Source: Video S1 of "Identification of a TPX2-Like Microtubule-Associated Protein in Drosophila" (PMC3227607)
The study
The author studies the Drosophila protein Ssp1/Mei-38, called D-TPX2 in the movie, in the cultured Drosophila cell line S2, asking where it is in the cell, whether it binds microtubules, and what happens when it is depleted by RNAi.

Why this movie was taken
Earlier loss-of-function work on this protein used fixed cells, so here living cells were followed over time. The cells express GFP-tubulin (green, microtubules) and histone H2B-mCherry (red, chromosomes). Eight panels: the four on the left (2 × 2) are control RNAi, the four on the right (2 × 2) are D-TPX2 RNAi. Some panels carry an extra printed note by the author. Cells sat on concanavalin A-coated glass-bottomed plates at 25°C, control and treated cells plated side by side. Wide-field microscopy, 40× 1.30 NA objective, one image every 2 min; the printed clock runs from 0 to 480 min. Scale bar 5 µm.

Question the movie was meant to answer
How do the spindle and chromosomes behave through cell division, and how long does division take, in control and in D-TPX2 RNAi cells?

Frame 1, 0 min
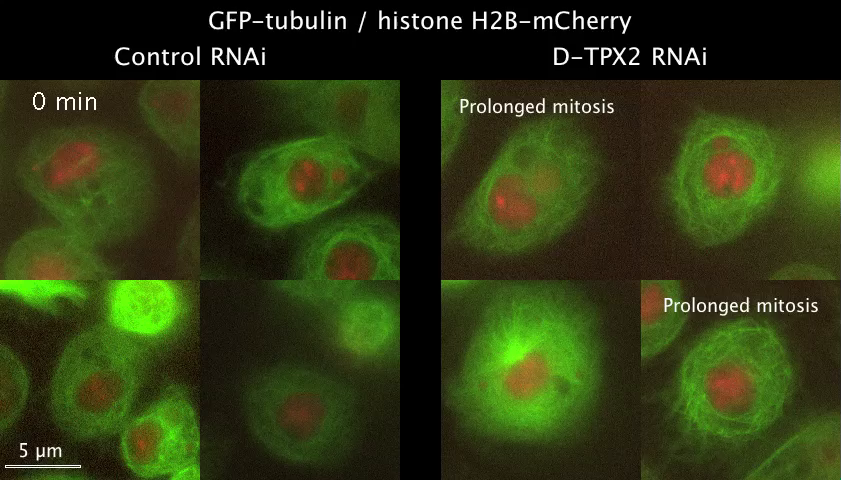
These cultured S2 cells divide by turning the interphase microtubule network into a bipolar spindle that captures the duplicated chromosomes, aligns them and pulls them apart. GFP-tubulin reports the microtubules and H2B-mCherry the chromatin. In flies, spindle microtubules are known to arise from centrosomes, from around chromosomes and kinetochores, and from existing microtubules. Vertebrate TPX2 promotes microtubule assembly near chromatin and activates Aurora A, but the fly relative lacks the Aurora A and kinesin-5 interaction domains (PMC12669969); in S2 cells its depletion slows microtubule regrowth from kinetochores (PMC9323100). If its loss weakens kinetochore attachments, the spindle checkpoint should delay anaphase.

Nearly all the featured cells are still in interphase, control and depleted alike. Their H2B-mCherry fills rounded nuclei, with brighter spots that are probably heterochromatin, and their microtubules form a loose meshwork around the nucleus without a dominant centre, as expected because S2 centrosomes nucleate little in interphase. D-TPX2 depletion has therefore not visibly dismantled the interphase array. One depleted cell differs: its microtubules radiate from an intense focus against the nucleus, probably maturing centrosomes as it approaches mitosis. Small extra chromatin bodies in a few cells, including a control, may be micronuclei or extra nuclei, so not every abnormality need come from the RNAi. The "prolonged mitosis" labels announce a later outcome; neither cell is in mitosis yet.

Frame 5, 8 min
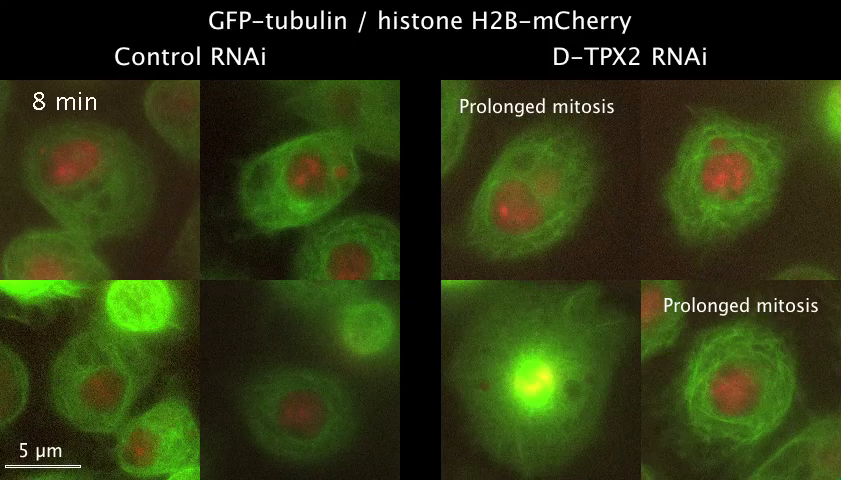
The depleted cell with the perinuclear focus has entered mitosis, supporting the earlier reading. By 2 min GFP-tubulin is no longer clearly excluded from the nucleus, so the nuclear envelope has probably become permeable; fly cells often open it only partly at first. From 4 min microtubules concentrate beside and then around the chromatin, and by 6 min H2B-mCherry has gathered into compact clumps. By 8 min the chromatin lies inside one dense microtubule mass, while the surrounding cytoplasm has lost most of its interphase array. Mitotic kinases probably make cytoplasmic microtubules turn over faster, freeing tubulin for assembly at centrosomes and near chromosomes.

Strong assembly is therefore still possible after D-TPX2 RNAi, though residual protein could contribute. Two poles cannot be resolved: they may not have separated, or the spindle may be seen end-on. The other seven featured cells remain in interphase, so division times cannot yet be compared.

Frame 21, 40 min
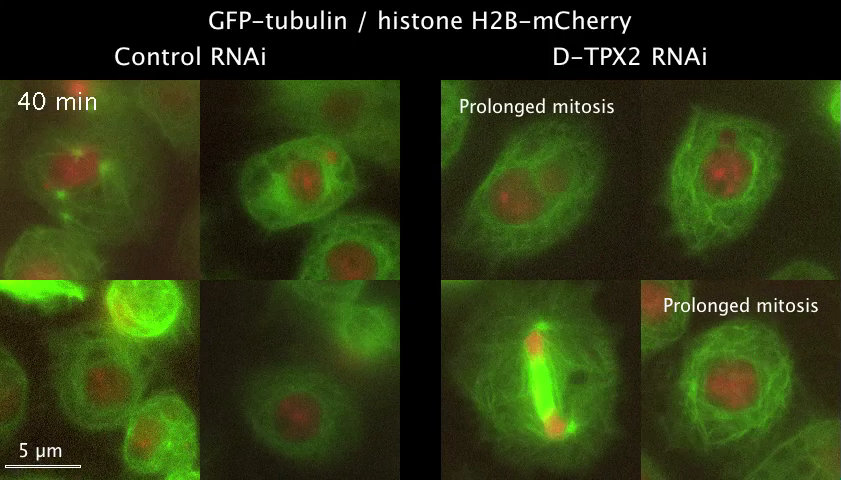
The D-TPX2-depleted mitotic cell has completed alignment and entered anaphase. By 14 min its microtubule mass is bipolar, so the earlier lack of resolvable poles was temporary. From 18 min centrosomes sit apart from the spindle tips, suggesting weakened attachment, although S2 spindles can focus poles without centrosomes and one cell cannot tie this to the RNAi. H2B-mCherry remains at the equator through 36 min and is split toward both poles at 38 min; by 40 min two chromatin masses lie near opposite poles, joined by a dense central spindle, while astral microtubules spread again as mitotic kinase activity probably falls. About 35 min from nuclear permeabilisation to anaphase argues against a long checkpoint delay here.

One control cell is approaching mitosis: tubulin foci strengthen from about 18 min and draw closer to the nucleus by 40 min, probably maturing centrosomes pulled by dynein. About four suggest centrosome amplification, common in S2 cells. Its chromatin is not clearly condensed. The other six cells remain in interphase.

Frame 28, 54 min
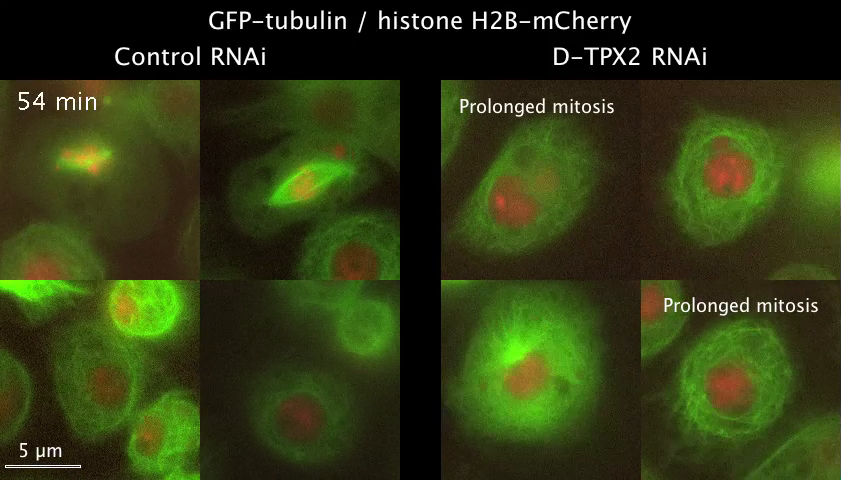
Two control cells have entered mitosis. In one, GFP-tubulin floods the nuclear area by 44 min as its envelope becomes permeable; microtubules surround the chromatin by 48 min and form a tapered bipolar spindle by 52-54 min. Its chromosomes have not yet formed a tight plate, suggesting prometaphase, while a small chromatin body lies outside the spindle. In the other, tubulin enters the nuclear area at 46 min, and the scattered foci then give way to a short microtubule mass around clumped chromatin, probably as extra centrosomes cluster, which in S2 cells depends on motors such as kinesin-14.

The dividing D-TPX2-depleted cell progresses through telophase to 52 min. Its upper chromatin rounds into a reforming nucleus, its central spindle thins and splits into bundles, and one side indents, with cytokinesis probably under way. Its lower chromatin starts as one compact mass, then from 42 min curls around a dark, unlabelled inclusion, probably a vacuole, and by 52 min stretches into lobes beside the aster. Segregation itself therefore looked even, and the inclusion probably deforms the daughter chromatin afterwards. The 54 min images of all four depleted cells repeat their opening state, so they say nothing about this moment. Both "prolonged mitosis" cells remain in interphase through 52 min.

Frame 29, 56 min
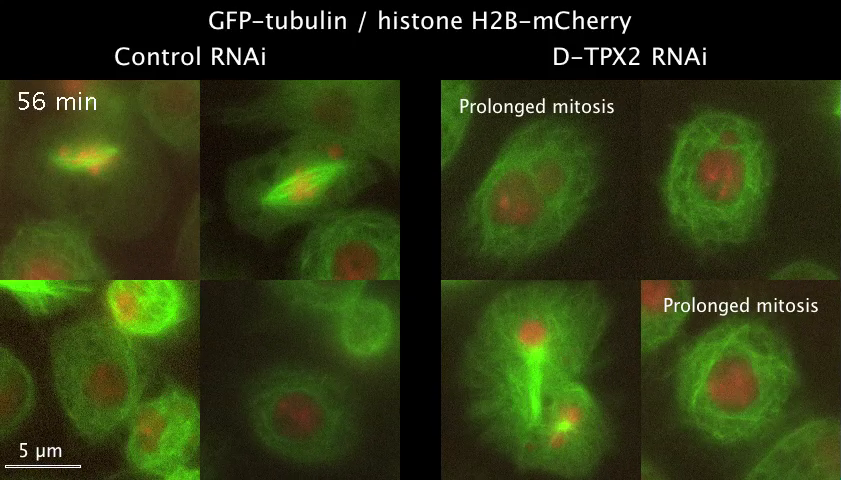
The D-TPX2-depleted cell is completing telophase. The upper daughter's H2B-mCherry forms one compact, rounded mass. Central-spindle microtubules are gathered into a dense bundle running toward the lower daughter, whose outline is indented from its sister, consistent with furrow ingression; completed abscission cannot be judged. The lower daughter now holds two chromatin clumps on either side of a bright tubulin focus, probably a centrosomal aster. Since this chromatin was one compact mass at 40 min, the clumps are more likely a single set split into lobes as it curled around the inclusion and aster than the result of uneven segregation.

In the control cell that had scattered foci, the short microtubule mass has become a tapered, apparently bipolar spindle, supporting centrosome clustering. Its chromosomes are still strewn along much of the spindle, so it is in prometaphase. The second control spindle stays bipolar, with most chromatin near its middle but a small body still outside. Neither has entered anaphase, and both "prolonged mitosis" cells remain in interphase.

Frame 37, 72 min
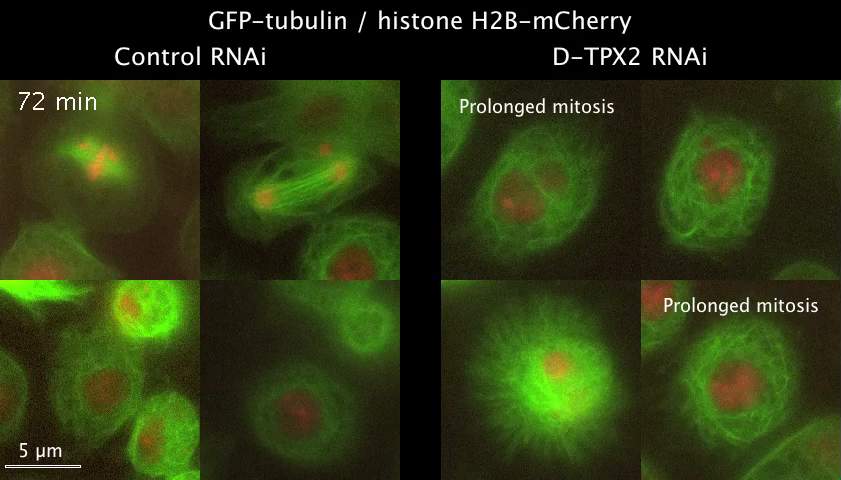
The D-TPX2-depleted cell is probably failing cytokinesis. Its central-spindle bundle loosens into separate bundles by 62 min instead of tightening into a midbody, the indentation between the daughters fades by 64-66 min, and the chromatin masses draw together within one rounded outline. The two chromatin lobes of the lower daughter rejoin by 66 min, supporting a deformed single set. By 72 min one nucleus is clear, the other is faint, and dense microtubules radiate to the periphery. The furrow seems to have regressed, which would leave a binucleate cell, though one daughter sliding beneath the other remains possible. One case does not implicate D-TPX2.

The second control cell enters anaphase abruptly: its plate splits into two parallel sister sets at 70 min and they occupy opposite ends at 72 min with microtubule bundles between, as expected once cohesin is cleaved. This is 26 min after its nucleus became permeable, somewhat shorter than the depleted cell's 35. From 64 min a tubulin focus sits off one of its spindle tips, so partial centrosome detachment also occurs without D-TPX2 RNAi. The first control aligns slowly. From 60 to 68 min a central plate forms, but chromosomes remain near both poles, which should keep the checkpoint active; by 72 min fewer lie off the plate. Both "prolonged mitosis" cells remain in interphase.

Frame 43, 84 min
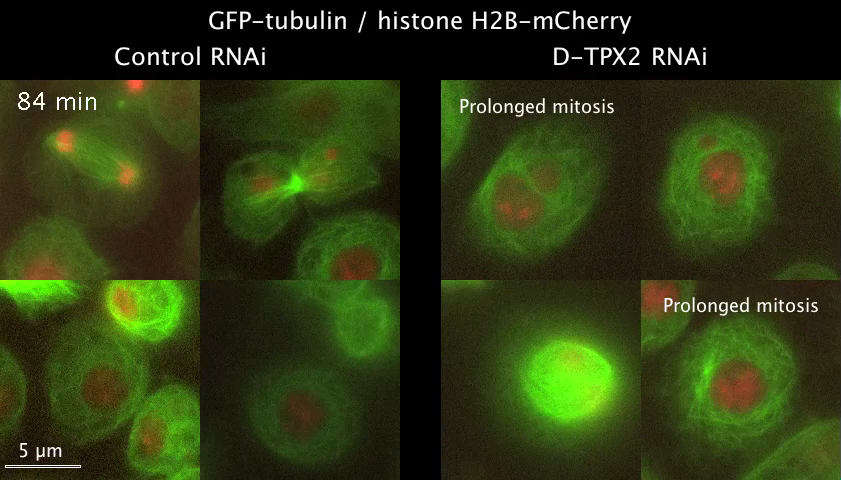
The control cells reach anaphase and furrowing. In the cell that divided first, central-spindle microtubules draw together from about 74-76 min, the cortex pinches in clearly by 82 min, and by 84 min a bright tubulin focus fills the narrow waist, probably the forming midbody. A clear furrow thus took roughly 12 min to appear after anaphase began, probably driven by RhoA-dependent actomyosin contraction. The small stray chromatin body now lies in one daughter, and abscission cannot be judged. In the other control, the last off-plate chromosome joins the plate between 76 and 80 min. Its chromatin opens into two sets at 82 min and reaches both poles at 84 min, about 36-38 min after nuclear permeabilisation. Anaphase following within about 2 min of full alignment fits a checkpoint held by the stragglers, and shows that late alignment occurs without D-TPX2 RNAi.

The D-TPX2-depleted cell retracts its radial microtubule fringe and compacts into a dense, rounded body, with no furrow reappearing. Two faint chromatin areas fit binucleation, but bright tubulin partly masks them. Detachment or early death are possible. In one "prolonged mitosis" cell microtubules gather beside the nucleus, but both remain in interphase.

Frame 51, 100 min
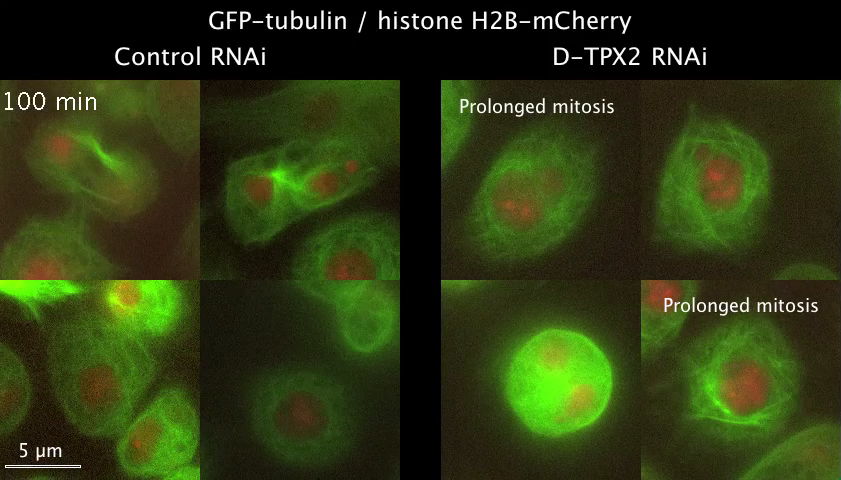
The first control to divide builds an intercellular bridge and then begins to lose it. Its waist is narrowest at 88-90 min, where two tubulin tufts face each other across a dark gap, probably a young midbody, 18-20 min after anaphase began. From 92 min the tufts merge again and the waist broadens, and by 100 min one side of the cleft has filled while the focus persists. The furrow is therefore probably regressing before abscission. Its chromatin has meanwhile broadened into reforming nuclei; the small chromatin body stays separate, probably as a micronucleus.

In the later-dividing control, central-spindle microtubules bow out into peripheral bundles by 90 min, then gather toward one side as the cell narrows at 98-100 min. An asymmetric furrow is probably compacting them, roughly 15-18 min after anaphase.

The D-TPX2-depleted cell now looks clearly binucleate. As its rounded body widens, two separate H2B-mCherry areas come into view by 90 min and persist on either side of dense tubulin, within one smooth outline and with no furrow. This strengthens cytokinesis failure over hidden daughters. Why it stays round is unclear.

In one "prolonged mitosis" cell, perinuclear microtubules sharpen into a focus and thick bundles from 90 min, possibly early centrosome maturation. Both such cells remain in interphase.

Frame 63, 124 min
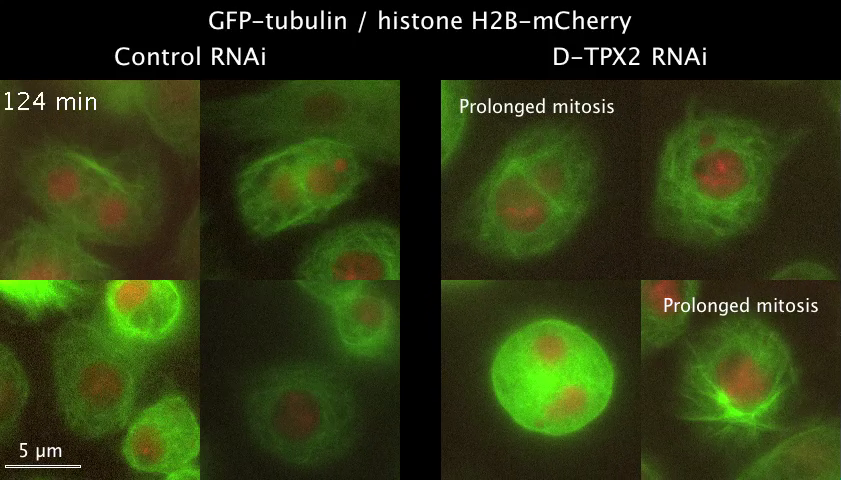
Both dividing control cells now look as if they are failing cytokinesis. In the first to divide, the waist has filled out by about 104 min, the bright focus dims from about 108 min, and microtubules run the length of one smooth outline around both nuclei, suggesting that the furrow regressed before abscission. In the other, the lateral central-spindle bundle thins and loosens through 114-124 min while two rounded nuclei draw closer, with no clear boundary between them. The 118 min images of all four controls repeat their opening state, so they do not bear on this. Overlapping daughters remain possible. Something shared by the cultures, perhaps strong adhesion to concanavalin A, could hinder furrow completion, so the similar failure in the depleted cell, which stays round and binucleate, should not be credited to D-TPX2 loss.

One "prolonged mitosis" cell is now probably in prophase. Its perinuclear bundles converge into a bright aster by 112-116 min, with radiating microtubules by 124 min, so centrosomal assembly proceeds after D-TPX2 RNAi. Its chromatin is still one nuclear mass; the other labelled cell remains in interphase.

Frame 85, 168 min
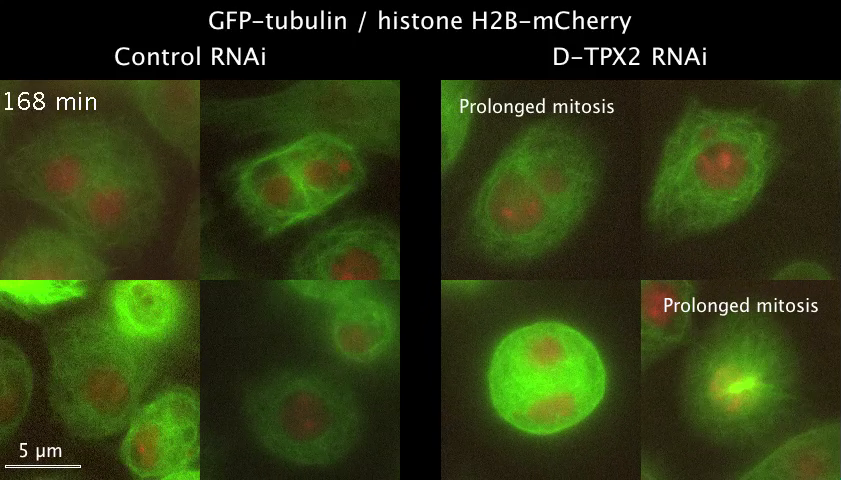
The labelled D-TPX2-depleted cell that was in prophase has now probably entered mitosis. Its perinuclear bundles gather into one intense aster, which moves against the nucleus by 132 min and stays there. The chromatin looks patchier by 160 min. At 164-166 min the aster dims abruptly, and by 168 min GFP-tubulin spreads into the nuclear region, long astral microtubules have faded, and a short dense microtubule bar lies among the chromatin clumps, suggesting a permeable envelope and early spindle assembly. The duration of mitosis should therefore be counted from about 166 min, not from aster formation. The single focus suggests that centrosomes stayed together or overlapped along the viewing axis, so the bar could be a short bipolar or a still-monopolar spindle.

Both divided control cells remain binucleate within one outline, with interphase-like arrays and no visible midbody, strengthening cytokinesis failure. The round depleted cell keeps two nuclei and does not respread. The other labelled cell remains in interphase.

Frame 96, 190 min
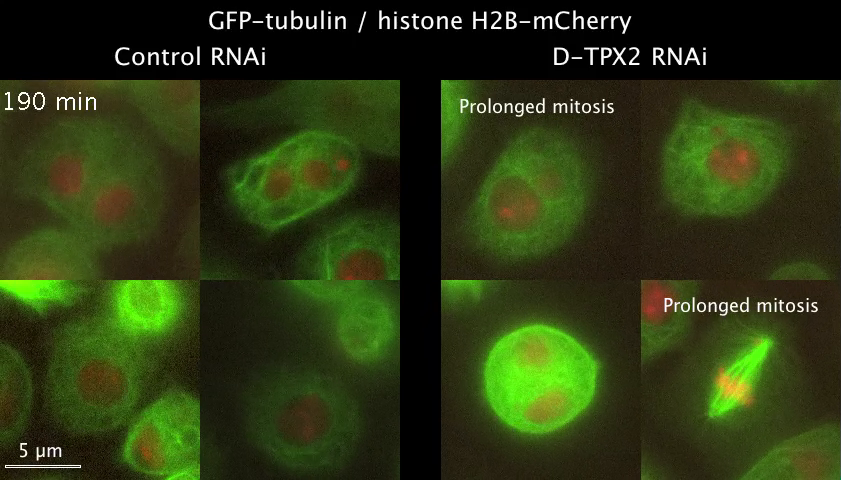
The labelled D-TPX2-depleted mitotic cell has built a bipolar spindle and is gathering its chromosomes toward an equator. The bar seen at 168 min gives way to a radial microtubule mass ringed by chromatin clumps at 172-176 min. It then elongates from 180 min and shows two tapered poles by 186 min. The centrosomes probably began close together and were pushed apart, as kinesin-5 is known to do in S2 cells; a bipolar spindle tilting from end-on into the focal plane could look similar, especially in the rapid step from 182 to 186 min.

By 190 min distinct bundles, probably kinetochore fibres, run from the poles to a chromatin band that is still ragged and lies nearer one pole. Bipolarity is therefore attainable after this RNAi, but alignment looks incomplete. Mitosis has lasted only about 24 min, within the 26 and 36-38 min that two controls took to reach anaphase, so it is not yet prolonged.

The other labelled cell stays in interphase, and the binucleate cells remain binucleate.

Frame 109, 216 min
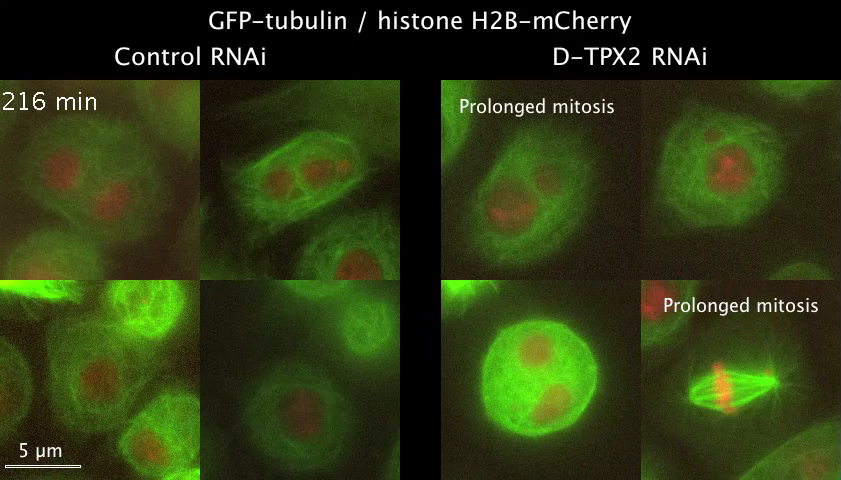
The labelled D-TPX2-depleted cell is now held in metaphase, with no anaphase about 50 min after mitotic entry, compared with 26 and 36-38 min in the two controls that have divided. Its ragged chromatin has tightened into a plate across the kinetochore fibres from about 194 min, so most chromosomes can biorient after this RNAi. A small H2B-mCherry body, however, stays near the far pole throughout, probably an unaligned chromosome whose kinetochore keeps the spindle checkpoint on.

The plate remains nearer one pole while the whole spindle swings by 216 min. Astral microtubules fan mainly from the pole farther from the plate, but short fibres also radiate from the nearer pole at 194-200 and 208-212 min, so both poles probably carry a centrosome. The nearer pole's blunt end at 216 min is probably a matter of tilt or focus. The swing itself probably reflects cortical pulling on these astral microtubules. One cell cannot show that D-TPX2 loss caused the poor alignment, since chromosomes also lingered near the poles in one control.

The other featured cells show no mitotic change.

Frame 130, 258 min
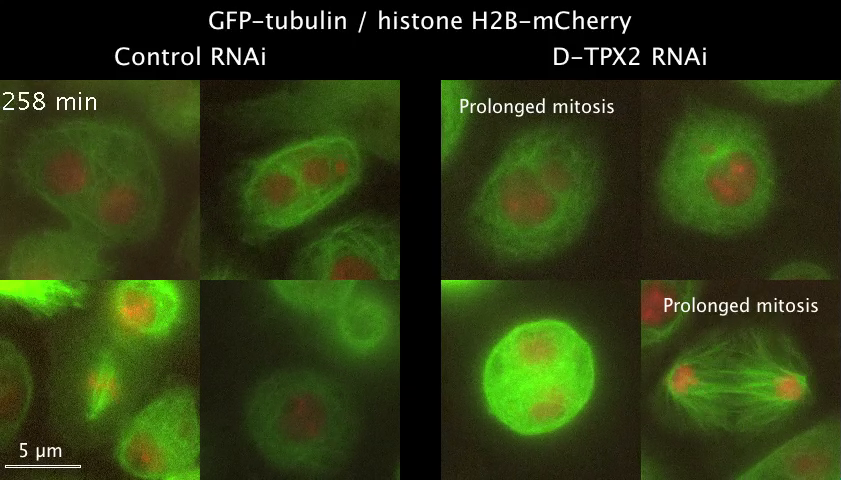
The labelled D-TPX2-depleted cell has finally satisfied the checkpoint and entered anaphase. Before that, the stray H2B-mCherry body drifts off its pole along the astral microtubules at 224-230 min, returns by 232 min and rests there to 238 min. It then travels along the spindle to the plate at 240-244 min. Such a move is what a mono-oriented chromosome does when it is carried to the equator, probably by plus-end-directed motors, and attaches to both poles. The plate is still single at 252 min, splits into two parallel sister sets at 254 min, and by 258 min two compact, similar-sized chromatin masses sit at opposite poles; a fragment trailing one mass at 256 min is no longer distinct. Anaphase began about 10 min after the last chromosome joined and about 88 min after mitotic entry, two to three times the control interval so far, so the delay is real in this cell. Central-spindle bundles and astral microtubules now extend from both ends.

A third control cell enters mitosis: a perinuclear tubulin focus strengthens from 224 min, tubulin floods the nuclear area at 248 min, and by 252-258 min a small, tapering, probably bipolar spindle surrounds its chromatin. The other labelled cell remains in interphase.

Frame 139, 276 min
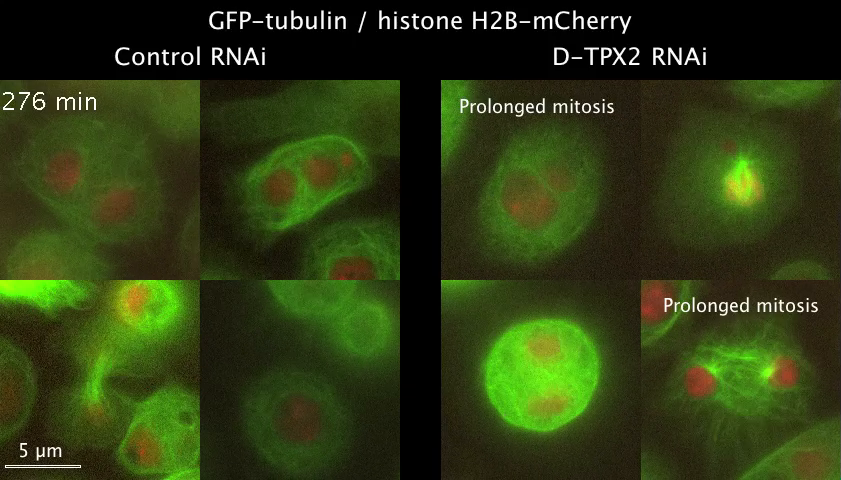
The labelled D-TPX2-depleted cell is leaving mitosis. After its late anaphase, the two H2B-mCherry masses round into compact nuclei by about 268 min, while central-spindle bundles bow outward and give way to a loose meshwork instead of a midbody. Bright tubulin foci, probably centrosomes, shift to the facing sides of the nuclei, which move closer together. An indentation around 266-272 min does not deepen into a clear furrow, so cytokinesis may be failing, as in the adherent controls.

The third control cell is still in metaphase at 264 min; its chromatin splits at 266 min and lies at opposite ends by 268 min, about 18 min after tubulin entered its nucleus, the quickest so far. By 276 min its central spindle has narrowed into one dense bundle, consistent with furrow ingression, though its outline is faint.

An unlabelled depleted cell enters mitosis: tubulin gathers beside the nucleus, floods it by 272 min as the envelope probably becomes permeable, and by 276 min forms a compact assembly with one bright focus around the chromatin. Its small chromatin body remains outside. The other labelled cell stays in interphase.

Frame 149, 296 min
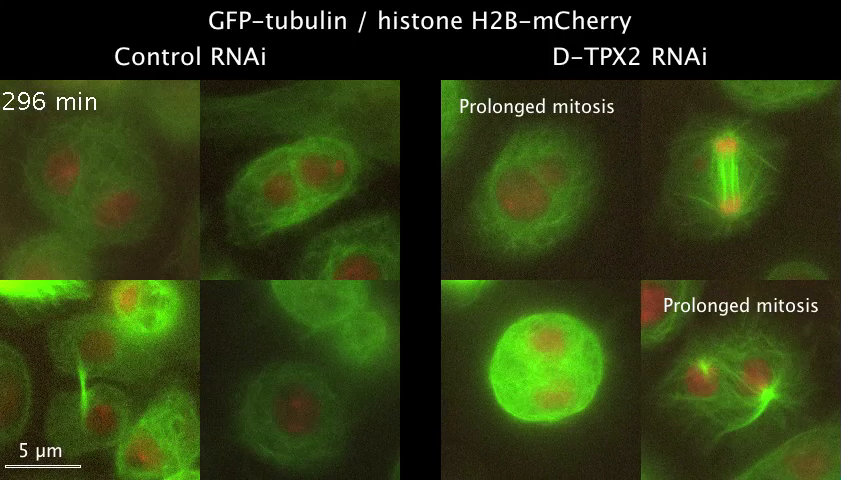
The unlabelled D-TPX2-depleted cell passes through mitosis quickly, showing that the labelled cell's delay is not universal after this RNAi. Its compact assembly becomes a tapered bipolar spindle by 280 min, too abruptly to exclude tilting into focus. Its chromosomes form a plate by 282-286 min that holds through 294 min, and at 296 min they lie at opposite poles with parallel central-spindle bundles between and astral microtubules extending. Anaphase thus began about 22-24 min after envelope permeabilisation, within the 18-38 min range of the three controls so far; residual protein could explain this. The small outside chromatin body did not block anaphase, so it probably sends no effective checkpoint signal.

In the labelled cell that had been delayed, the bundle linking the centrosomes disappears by 296 min without a midbody. The paler nuclei move closer within a shared meshwork, strengthening cytokinesis failure. The third control instead compacts its central spindle into a thin bundle beside a distinct daughter boundary, probably a late intercellular bridge; abscission is unproven. The other labelled cell remains in interphase.

